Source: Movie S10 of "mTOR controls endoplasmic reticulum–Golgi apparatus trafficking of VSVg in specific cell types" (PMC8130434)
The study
The authors use the RUSH assay in several cultured cell types to ask whether mTOR signalling affects movement of a model cargo, VSVg, between the endoplasmic reticulum (ER) and the Golgi apparatus. VSVg-EGFP is held in the ER by a streptavidin-tagged hook (Ii); added biotin breaks this link and frees the cargo.

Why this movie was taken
It is the example of TSC1 knockdown; a companion movie shows the empty-vector control (pLKO). Primary human dermal fibroblasts received a lentiviral shRNA against TSC1, whose loss is known to hyperactivate mTORC1, and were electroporated with the RUSH plasmid. Single greyscale panel: brightness is VSVg-EGFP. Live spinning-disc imaging at 37 °C, maximum-intensity projections of z-stacks, one frame every 2 min; biotin added at time 0. No scale bar is shown.

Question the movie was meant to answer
How does the distribution of VSVg-EGFP change over time after biotin addition in a fibroblast with reduced TSC1?

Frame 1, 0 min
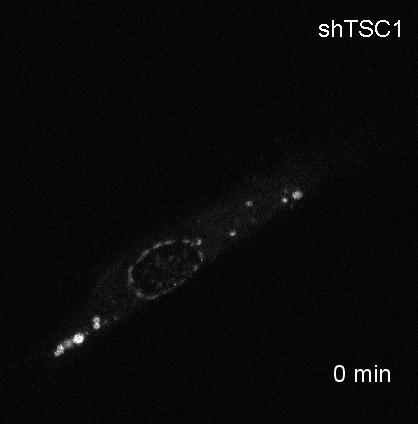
This spindle-shaped dermal fibroblast is holding its VSVg-EGFP in the ER, at the starting line of the secretory pathway. The hook, Ii fused to streptavidin, stays in ER membranes and grips a streptavidin-binding tag on the cargo. Biotin outcompetes the tag, so the whole pool is released almost together. Freed VSVg, a transmembrane glycoprotein, is known to concentrate at ER exit sites, leave in COPII carriers, reach the Golgi beside the nucleus and then travel on to the plasma membrane. TSC1 normally stabilises the TSC complex that restrains Rheb, so its loss hyperactivates mTORC1; the experiment asks whether that alters the cargo's journey.

At biotin addition, VSVg-EGFP outlines the nuclear envelope, which is continuous with the ER, and gives a faint haze through the cytoplasm, probably the thin peripheral ER. No compact ribbon beside the nucleus stands out, so the Golgi has not yet visibly filled. The brightest signal sits in round bodies along both arms of the cell. Being there already, they are unlikely to be products of this release; they could be cargo aggregates in the ER, lysosomes holding degraded or leaked cargo, or autofluorescent granules. Whether they empty after biotin should help separate these.

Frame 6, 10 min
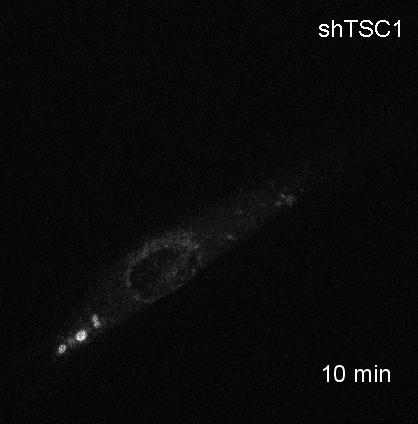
VSVg-EGFP is starting to leave its clustered ER state, and the first of it is probably reaching the Golgi. For the first 8 min the cargo barely redistributes: the nuclear envelope stays a crisp, beaded line, and only the bodies in the longer arm fade. Biotin must enter the cell and displace the tag, and cargo must then gather at exit sites, so a lag is expected.

By 10 min the beads have blurred and dimmed. The new haze does not surround the nucleus evenly: it forms a soft crescent along one flank and around the end facing the longer arm, while the rest of the perinuclear cytoplasm hardly gains. Spreading through perinuclear ER should be more even, so early delivery to a one-sided Golgi is likelier, although the haze is still too faint to show a ribbon. A focus shift alone would not move signal from the envelope into one crescent.

The longer-arm bodies are now dim and ragged. Streptavidin is tetrameric and can cross-link cargo, so biotin may be dissolving clusters, which favours ER aggregates over autofluorescence for these bodies. The opposite arm's bodies mostly persist, so the two groups may differ.

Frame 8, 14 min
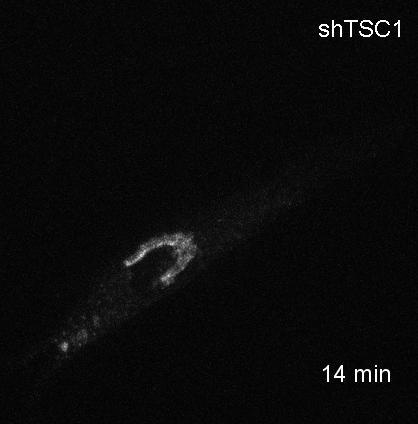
VSVg-EGFP is leaving the ER and filling the Golgi. By 12 min the cargo marks a broad crescent hugging the nucleus on the side facing the longer arm, and by 14 min this is brighter and sharper, with the shape expected of a Golgi ribbon wrapped around the nucleus. Meanwhile the rest of the nuclear envelope fades almost to background, so the ER is emptying as the Golgi gains; bleaching would not brighten one while dimming the other.

The shorter-arm bodies now break into dim granules, mostly by 12 min, and the longer-arm ones vanish. This favours biotin-releasable ER aggregates over lysosomes or autofluorescence. Small puncta near the shorter arm at 12 min may be exit sites or COPII-derived carriers, but could be aggregate remnants.

In the companion empty-vector cell the Golgi becomes visible only at about 26-28 min. That gap cannot yet be credited to TSC1 loss, because Golgi filling in two other control cells of the study starts anywhere from about 12-14 min to 42-44 min.

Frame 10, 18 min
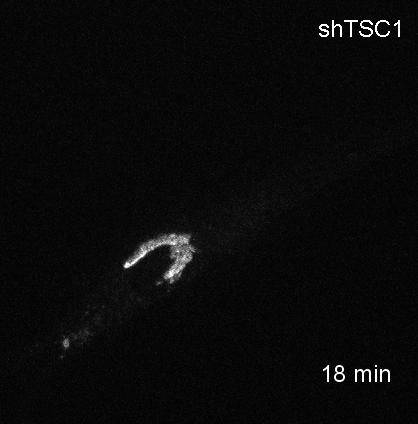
The Golgi is still taking in VSVg-EGFP faster than it sends it on, and most of the visible ER pool is now gone. From 14 to 18 min the ribbon brightens steadily while keeping nearly the same curve around the nucleus, so cargo is loading stacks already in place rather than building a new structure. Over the same minutes the haze in both arms fades and the rest of the nuclear envelope becomes almost invisible, as expected if VSVg diffuses through the continuous ER to exit sites and leaves in COPII carriers.

The brightest spots are at the ribbon's ends, perhaps because stacks overlap there in projection. No carriers can be seen streaming outward, so export to the plasma membrane is not yet evident, though faint or fast carriers would be missed at 2-min sampling.

The shorter-arm granules keep dimming, but one body persists. It may be a slowly dissolving aggregate, or a lysosome or autofluorescent granule, so the bodies need not all be alike.

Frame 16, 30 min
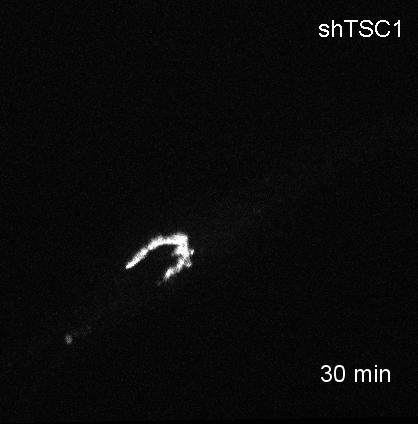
The Golgi finishes loading in this interval, and the VSVg-EGFP then becomes concentrated within it. The ribbon's total signal rises until about 24 min and then levels off to 30 min, while the haze in both arms thins to a faint remnant, so ER delivery has probably almost ended. The ribbon still gets brighter per unit area because it narrows, most strongly along its longer limb and at the bend, no longer mainly at its tips. The later brightening is therefore mainly cargo packing more tightly, with stacks or cargo domains drawing closer, although the brightest parts reach the display limit and could hide a small further gain.

The ribbon's side facing the longer arm changes most: it is broad and granular until about 22 min, then thins and becomes knobbly, with small buds on its outer edge from 24-26 min. These could be trans-Golgi carriers beginning to form, since VSVg is known to leave from there, or simply stacks rearranging. No bud is clearly seen to detach, so export remains unproven.

The lone shorter-arm body dims by about a third up to 24 min and then holds steady while its neighbours vanish. It may have lost some releasable cargo and kept a core that biotin does not release.

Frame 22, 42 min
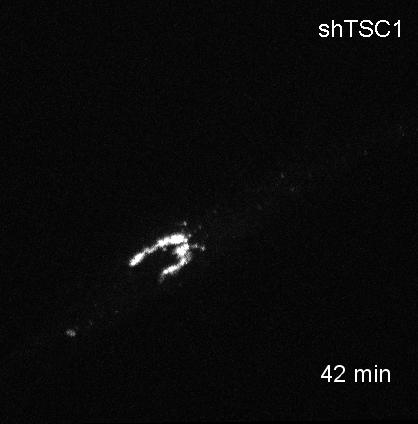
The Golgi has probably begun exporting VSVg-EGFP. Isolated cargo puncta appear in the longer arm at 34 and 36 min, then become more numerous, scattering from near the ribbon to far along the arm by 40-42 min. A few also dot the shorter arm at 42 min. The buds on the ribbon's bend persist, and by 42 min one has become a thin, beaded projection with separate puncta nearby. This strengthens the trans-Golgi carrier reading. In other cells, VSVg leaves in tubules and vesicles that motors pull along microtubules, which in a spindle-shaped fibroblast would probably send them down the arms. Late ER-derived carriers or cargo-bearing endosomes remain possible, because 2-min sampling cannot track individual puncta.

The ribbon stays bright but becomes uneven, its longer limb pinching into thin stretches and knobs from about 36 min, perhaps through local cargo loss or stack rearrangement. Most cargo is still in the Golgi, so export is only starting. The lone shorter-arm body persists.

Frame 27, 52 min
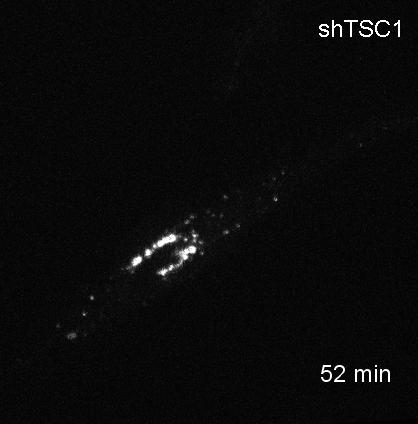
The Golgi is now exporting VSVg-EGFP into both arms, and its own cargo pool is becoming smaller and patchy. The beaded projection at the bend is gone by 44 min, leaving separate puncta nearby. From 44 to 52 min cargo puncta become brighter and more numerous, densest beside the bend and trailing along the longer arm; bright ones also appear in the shorter arm at 50-52 min. By 52 min the perinuclear cargo has fallen by about a fifth from its level at 30-34 min. The lone shorter-arm body, imaged in the same way, loses little over that time, so bleaching is unlikely to explain most of the fall. Puncta building up as the ribbon drains favours post-Golgi carriers over late ER carriers, though some could be endosomes.

The ribbon stays continuous until about 46 min, then its longer limb separates into knobs and the bend opens by 50-52 min. Since only cargo is labelled, carriers may have drained the thin links between stacks, or the Golgi itself may be fragmenting. No cell-surface outline is visible, but delivered VSVg would be spread thinly over the plasma membrane, so arrival there is unproven.

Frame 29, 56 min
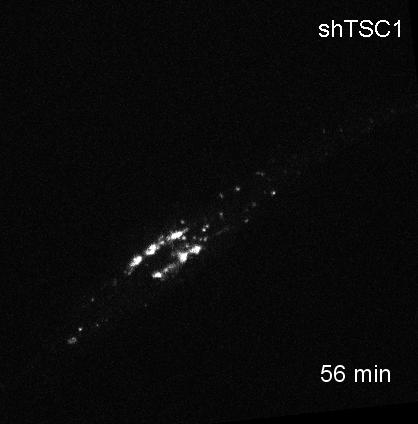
The Golgi keeps sending VSVg-EGFP outward, and some of it now seems to leave in tubules as well as round carriers. A faint straight thread runs from near the ribbon's bend into the longer arm, hinted at by 54 min and clearer at 56 min. It lies along the cell's axis, as expected of a tubular carrier drawn along microtubules, though a fast carrier smeared during z-stack capture could look similar. In other cells, tubular carriers of a different cargo have been imaged leaving the Golgi along microtubules (PMC10041652). Puncta rearrange between frames in both arms, and faint ones reach far along the longer arm, so carriers are probably still moving toward distant membrane.

The ribbon's longer limb looks split into three knobs at 54 min, and dim cargo bridges most of the gaps again at 56 min. This is probably not a real break and repair: the whole perinuclear pool and the lone shorter-arm body dim together at 54 min and return together at 56 min, as if that part of the cell briefly left focus. The bright knobs do remain at 56 min, so cargo is unevenly spread along the limb, but its links are not shown to be cut.

The lone body looks hollow at 56 min, which hints at an endosome or lysosome.

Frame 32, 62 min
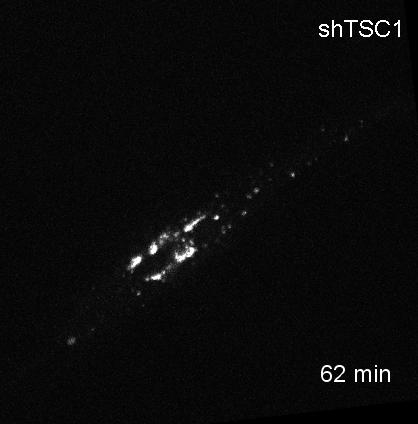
The Golgi keeps exporting VSVg-EGFP, yet after an hour most of the visible cargo is still in it. The thread in the longer arm is fainter at 58 min and gone by 60 min, as expected of a short-lived tubule. From 58 min the longer limb's end at the bend tapers into a finger pointing down the longer arm. It lasts through 62 min, so it is more likely a drawn-out Golgi or trans-Golgi element, perhaps pulled along microtubules, than a carrier already leaving.

The membrane behind it thins to dim granules by 60-62 min, leaving cargo in separate knobs; the other limb gaps, then is faintly bridged again, favouring uneven cargo over a lasting break.

Not all carriers keep moving: one punctum just ahead of the finger hardly shifts from 58 to 62 min, and may be paused, tethered or an endosome, while others rearrange. In the shorter arm, puncta appear beyond the lone body at 58-60 min, then most disappear by 62 min, through fusion, movement or focus.

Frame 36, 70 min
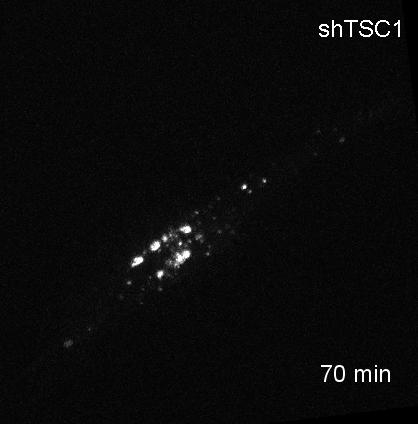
The Golgi's remaining VSVg-EGFP is drawing into compact, separate knobs as the links between them lose cargo. The finger at the bend shortens steadily, to a thin spike by 66 min and a rounded knob by 70 min. This supports a drawn-out Golgi or trans-Golgi element that recoils or sheds its tip; no departing tubule is caught. The shorter limb's end also changes from a bar to a round knob by 66 min, and the bridge behind it breaks into dim granules by 68-70 min. Since this lasts several frames, cargo-poor links alone are now a less secure explanation: the Golgi may really be separating, although a Golgi membrane marker would be needed to tell.

The paused punctum ahead of the finger probably starts moving outward. It keeps its place to 64 min; a punctum of the same unusual brightness lies a little farther out at 66 min and about half a nuclear length farther again, in mid-arm, at 68 min. There it sits with smaller companions and has slipped slightly back by 70 min. So a paused organelle can restart, as a carrier or endosome driven by kinesin would, but this one has not reached the arm's end and its outward run does not prove export. The lone shorter-arm body persists, dimmer.

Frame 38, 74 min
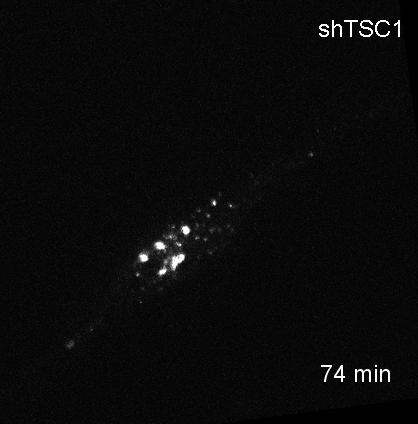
Some VSVg-EGFP puncta in the longer arm are travelling back toward the Golgi. The bright punctum that had run outward to mid-arm is much closer to the ribbon by 72 min, having covered about 0.4 of a nuclear length in one 2-min step, and then barely moves to 74 min, close to where it lay at 66 min. Its companions also lie farther in. A more distant punctum shifts inward at both steps while faint neighbours hold position, so this is not cell drift. If these are the same puncta, the out-and-back run suggests an organelle that uses both kinesin and dynein. That fits endosomes, perhaps with cargo taken back from the surface; post-Golgi carriers can also reverse, so identity stays open.

The Golgi's remaining cargo is compacting further. In the longer limb, a small knob closes on the middle one and joins it by 74 min, while the limb's far knob rounds up and moves nearer. The shorter limb's pieces also draw together. This argues against simple progressive dispersal, although the separate limbs need not share continuous membrane. The lone shorter-arm body persists.

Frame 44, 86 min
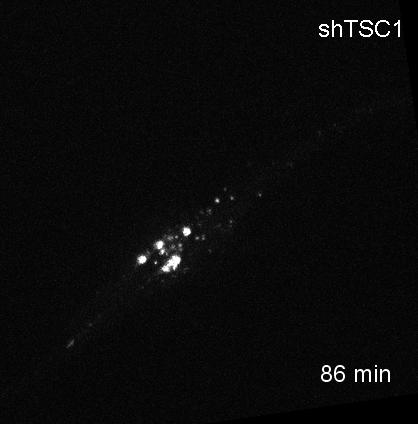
VSVg-EGFP movement has slowed, and the Golgi's remaining cargo holds as a few compact masses. The three knobs of the longer limb barely move from 74 to 86 min, while the shorter limb's pieces draw together and are nearly one irregular mass by 82-86 min. Cargo-rich membranes therefore seem to be clustering or fusing locally, though projection could hide a gap, and the two limbs stay apart.

Inward transport continues, then mostly stalls. What appears to be the distant longer-arm punctum runs toward the Golgi until about 78 min, slows, and hardly moves from 80 to 86 min; since 70 min it has come in by a little over one nuclear length. The bright one nearer the Golgi stays parked throughout. A punctum between them holds from 78 to 84 min and then steps inward by 86 min, so transport is intermittent rather than shut off. This run-and-pause behaviour fits endosomes driven by dynein and then tethered, although paused carriers remain possible. With few new bright puncta farther out, net export is now hard to see.

The lone shorter-arm body narrows into a short rod along the arm, favouring a deformable endosome or lysosome over a rigid aggregate.

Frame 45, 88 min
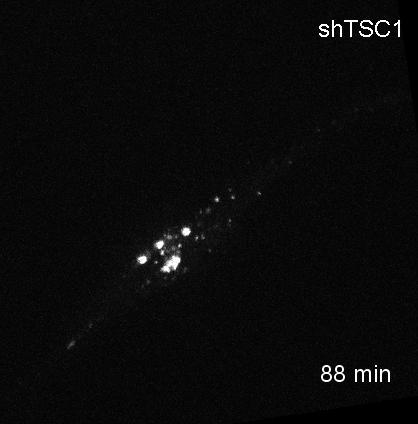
The VSVg-EGFP that remains is almost stationary as the movie ends. From 86 to 88 min the longer limb's three knobs and the shorter limb's irregular mass keep their places and shapes, and the brighter puncta in the longer arm stay parked, as expected of tethered or paused carriers or endosomes. One faint punctum beside them may have shifted slightly outward, too little to show renewed export. The lone shorter-arm body remains an elongated rod.

Over 88 min this fibroblast moved most visible cargo from ER to Golgi, with the ribbon clear by 14 min, loading finished at about 24 min and puncta spreading from about 34 min, yet bright perinuclear masses persist. I have called these Golgi because they trace back to the ribbon, but without a Golgi marker some could now be endosomes or lysosomes. Surface delivery was never seen directly. The companion empty-vector cell took the same steps later, with a visible Golgi at about 26-28 min and puncta at about 50 min, and its Golgi cargo also drew out and broke into knobs. The breakup is therefore not peculiar to TSC1 loss, and with one cell each the timing difference may be ordinary variation.

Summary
In RUSH, an ER hook holds VSVg-EGFP until biotin frees it, so one cargo wave can be followed through the secretory pathway. At 0 min this fibroblast kept cargo in the nuclear envelope, faint cytoplasmic ER and bright bodies in both arms. After about 8 min with little change, cargo began to gather in a one-sided crescent beside the nucleus at 10 min, and a Golgi-like ribbon was clear by 14 min. Its total signal rose to about 24 min and then levelled off, while the nuclear envelope and most bodies lost cargo, as expected of ER exit and Golgi arrival.

Puncta spread along the longer arm from 34 min and were common in both arms by 52 min, probably post-Golgi carriers carried along microtubules. By then the perinuclear pool had lost about a fifth of its signal and the ribbon's cargo was splitting into knobs. One bright longer-arm punctum ran outward at 66-68 min and came back by 72 min; a more distant one moved inward until about 80 min. Both then parked, suggesting endosomes or reversing carriers. By 86-88 min the remaining cargo sat almost still in three knobs and one irregular mass. Delivery to the plasma membrane was never seen.

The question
In this TSC1-knockdown fibroblast, VSVg-EGFP moves from the ER (0 min) into a perinuclear ribbon (10-24 min), then partly into scattered puncta (34-52 min), while the rest gathers into compact masses (70-88 min). The movie answers the descriptive question clearly for the ER-to-ribbon step, best shown by 0 and 18 min, but only partly for later steps. With no Golgi, endosome or surface marker, neither the puncta nor the final masses can be identified securely.

The companion pLKO cell follows the same order but later: its Golgi appears at about 26-28 min, roughly 16 min behind, and puncta at about 50 min. Most of the gap arises before the Golgi fills, so release or ER exit, rather than passage through the Golgi, is where the two cells differ. TSC1 loss cannot be credited with this: an untreated cell fills its Golgi from about 12-14 min, another control fibroblast only from about 42-44 min, and a TSC patient fibroblast at about 18 min. Variation between single cells, perhaps in biotin entry or aggregate dissolution, is as large as the difference. TSC1 depletion and mTORC1 activity are not shown either.

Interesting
First, the cargo-filled ribbon becomes separate knobs that persist and partly coalesce (52, 70, 88 min). The Golgi may be fragmenting, cargo may be segregating into domains, or some knobs may be endosomes. The cargo change is certain; the membrane change is not. The pLKO cell's Golgi cargo also breaks into knobs and fingers at 68-88 min, so this probably belongs to the draining phase rather than to TSC1 loss. Co-imaging GM130 and TGN46, with photobleaching to test continuity, would help.

Second, one bright punctum waits near the Golgi, runs outward, returns and parks again (58, 68, 72 min). I am fairly confident it is one organelle, because its unusual brightness hardly changes, but not of what it is. Faster imaging with Rab5 and Rab11 markers, surface antibody uptake and acute dynein inhibition could distinguish an endosome from a reversing carrier.

Third, most bodies present at 0 min disappear after biotin, but one in the shorter arm persists. It can be followed from about 10 min to the end; it loses about half its signal between 14 and 24 min, stays steady to about 52 min and becomes rod-like from 80 min. Most bodies are probably releasable ER aggregates; this one may hold an unreleasable core, or be an endosome or lysosome. A no-biotin control with ER and LAMP1 markers, plus untransfected cells for autofluorescence, would test this.

